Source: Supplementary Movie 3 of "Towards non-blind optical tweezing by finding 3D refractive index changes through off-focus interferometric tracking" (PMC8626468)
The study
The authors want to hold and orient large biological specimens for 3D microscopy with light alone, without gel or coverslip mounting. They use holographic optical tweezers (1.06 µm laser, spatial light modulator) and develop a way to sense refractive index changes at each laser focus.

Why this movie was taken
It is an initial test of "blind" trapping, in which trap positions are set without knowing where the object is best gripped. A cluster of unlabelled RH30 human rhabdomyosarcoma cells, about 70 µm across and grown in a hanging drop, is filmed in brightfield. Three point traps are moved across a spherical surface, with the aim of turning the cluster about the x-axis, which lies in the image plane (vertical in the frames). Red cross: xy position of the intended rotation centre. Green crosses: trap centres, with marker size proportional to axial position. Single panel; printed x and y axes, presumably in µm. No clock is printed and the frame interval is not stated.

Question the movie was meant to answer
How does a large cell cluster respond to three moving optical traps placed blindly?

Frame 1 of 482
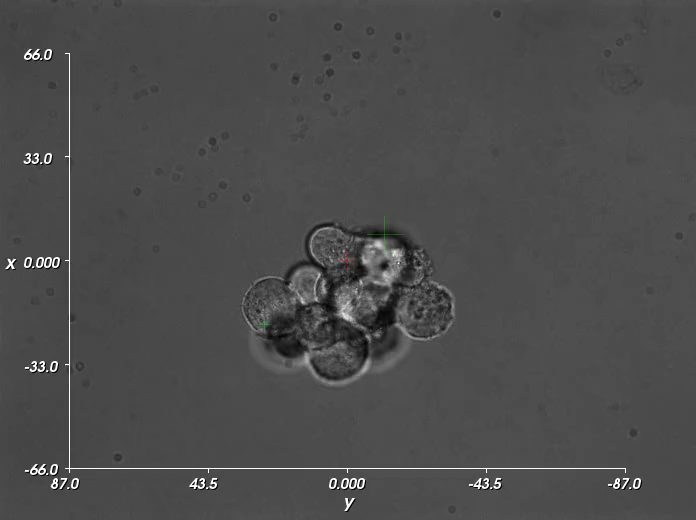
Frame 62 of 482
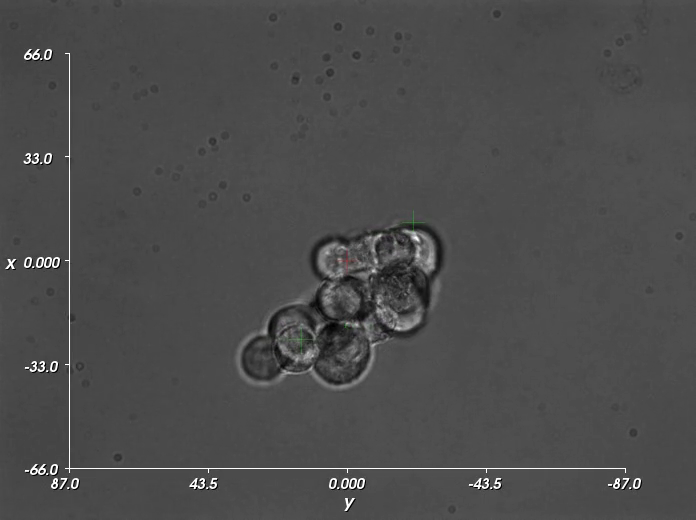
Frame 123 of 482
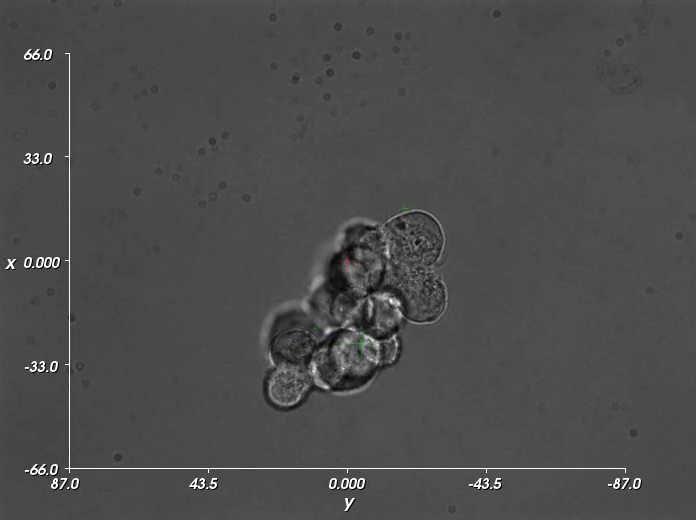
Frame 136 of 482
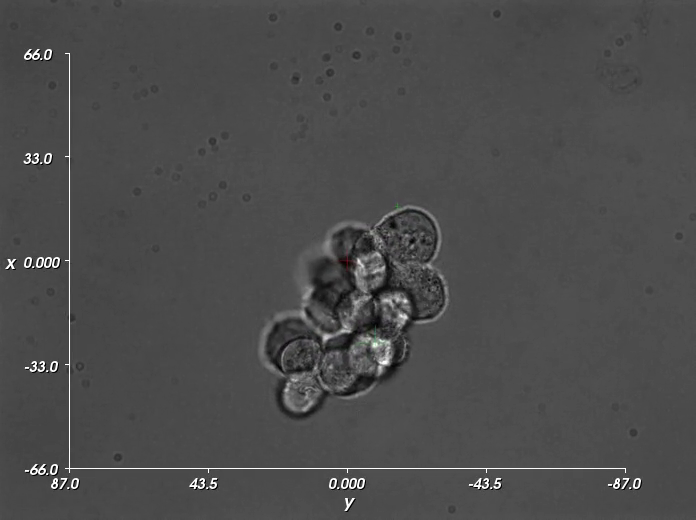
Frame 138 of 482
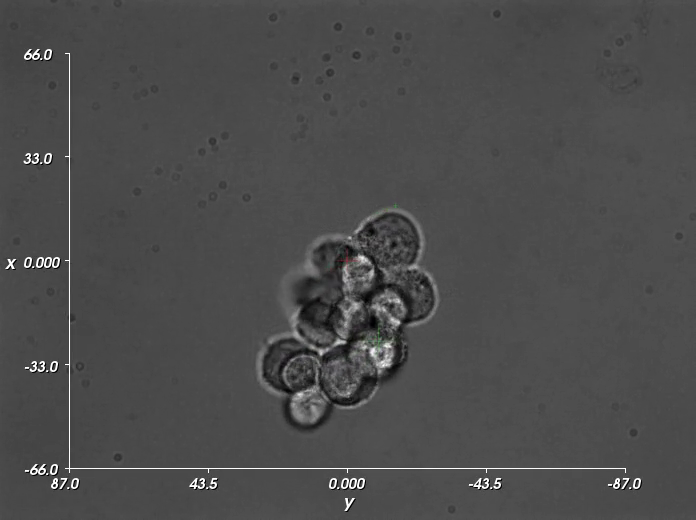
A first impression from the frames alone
One flank does not return with the rest, suggesting lasting rearrangement of contacts. Seen: at 468 the top cell, the opposite flank cell, the small pale cell and the lowest cell lie, by eye, within about 3 to 4 µm of their frame 1 places. The flank cell, if it is the same one, sits roughly 10 µm higher along the axis, and the blurred cell beneath it is also higher. At 482 the cell with rough material at its upper inner edge looks like the frame 14 flank cell and its rough body, displaced upward. One small rigid turn does not easily move a single flank and leave the others in place. Inference: contacts on that flank may have yielded plastically while no contact visibly broke. A depth difference or swapped cell identity could also explain it; the rough cell at 468 might be the small rough body of frame 1.

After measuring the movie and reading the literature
Cell cluster returns tilted; lasting rearrangement not shown
After about one light-driven turn, one side cell of a small cancer cell cluster sits 7 to 10 µm from its starting place; roughly half of this is tilt of the whole cluster, and the data cannot tell whether the rest is a rigid 3D turn, temporary bending or a lasting change in how the cells stick together.

The test that would decide was not possible: there is no depth stack or trap-free frame, only one turn, and the flank cell could not be followed unbroken. Cause is therefore untested.

A loose cluster of cancer cells was turned by three light traps and came back near its first pose. The first reader saw one flank cell fail to return and suggested that its contacts had yielded.

The offset is real. From frame 1 to the late frames the flank cell lies 7.3 to 9.5 µm higher in 6 of 6 comparisons (3 frames, 2 methods). By hand at 468, 3 of the 5 other measured cells keep their height within 1 µm; the deep cell beneath the flank rises about 3 µm. The background is still. That the late rough cell is the same flank cell is likely from its size, rough edge and deep neighbour, but inferred.

The reading is undecided. Height alone misleads: the other five cells show that the whole cluster returned tilted by 5 to 9 degrees. This removes 43 to 66 percent of the offset and leaves 2.5 to 5.2 µm. One rigid body turned in 3D, with near-far order kept as the halos show, fits both ends to 0.58 to 0.77 µm, about the tracking error. Within the first 42 frames the flank cell climbs 6 µm while the lowest cell keeps its height.

Some results speak against a purely rigid return. The residual after tilt exceeds 2 SD in 4 of 6 comparisons. Freeing the flank cell improves the fit most of 6 cells in both data sets. The hand improvement, 22.5, is just above the largest of 12 rigid simulations at the higher noise, 22.4; the automatic one, 15.4, is above the largest only at the lower noise, 11.8. Errors shared within each end could still produce this, and the fitted shift has no stable depth. Bending under the adjacent trap would look the same. I put lasting rearrangement at 0.3.

The paper reports a full turn in 140 s and slipping traps; no return error was found in the passages searched. In Fig. 1b the 140 s panel appears by eye to be the 0 s image and unlike the late frames viewed, so the figure suggests a more exact return than the movie shows. No other opened movie has a comparable turn. Aggregates are known to deform elastically or by sliding under load.

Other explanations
1. Lasting contact yield on the flank (0.3). For: F residual of 2.5 to 5.2 µm after tilt; freeing F is best of 6 cells, shift about 7 to 8 µm; projected F to W and F to D distances grow by 3.4 and 4.3 µm by hand, 1.6 and 2.1 µm automatic. Against: a rigid body already fits within error; the depth part of the fitted shift changes sign between hand and automatic data, so the shift is poorly fixed; in the fit without depth order freeing W was nearly as good by hand, 8.6 against 5.0. Contacts themselves were not measured.
2. Reversible bending under the trap (0.15). For: the top trap lies beside the flank, and F rises a further 7.3 µm from 468 to 482 while A moves 0.3 and W 2.6 µm. Against: nothing direct; no trap-free frame exists.
3. Swapped identity (0.05): F of frame 1 is the spotted cell D of 461, and the late rough cell is the small rough body of frame 1. For: D at 461 is spotted like F, and F was not followed unbroken. Against: size, rough edge and deep neighbour.
4. Drift or editing: background within 0.05 px; no repeated frames. Jumps near 137, 189 and 461 to 462 may be abrupt turns or skipped time.

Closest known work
Nearest opened: PMC2912296 (passages): under compression, cell aggregates act as elastic solids in the short term, or as liquids whose cells slide past one another. Same: lasting or temporary shape change of an aggregate under load. Differs: compressed aggregates, with its measured set CHO cells; no optical traps, no turning, no single flank. Left as new, if real: one flank shifting during a trap-driven turn. PMC8626468 (source, opened): same cluster, reports full rotation and slipping traps, no return error found. PMC10944478 (abstract only): ultrasound reorients tumour spheroids for imaging. PMC11061759 (abstract only): viscoelastic spheroids under constant compression. Six searches showed no paper on contacts yielding during trap-driven turning of a cluster.

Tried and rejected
Rigid fit without depth order needed a turn of about 50 degrees and reversed the near-far order of top and lowest cells by 468; halo signs for A (dark ring) and W (bright ring) are the same at 1 and 468, so it was rejected. The two-frame rigid fit passes but has little power. Four-cell 2D fits at 474 and 482 were not relied on. Simulations were not repeated with depth order, and only 12 were run per noise level. Tracking of all trap markers failed. Following F through the turn by eye was not completed because cells hide one another.

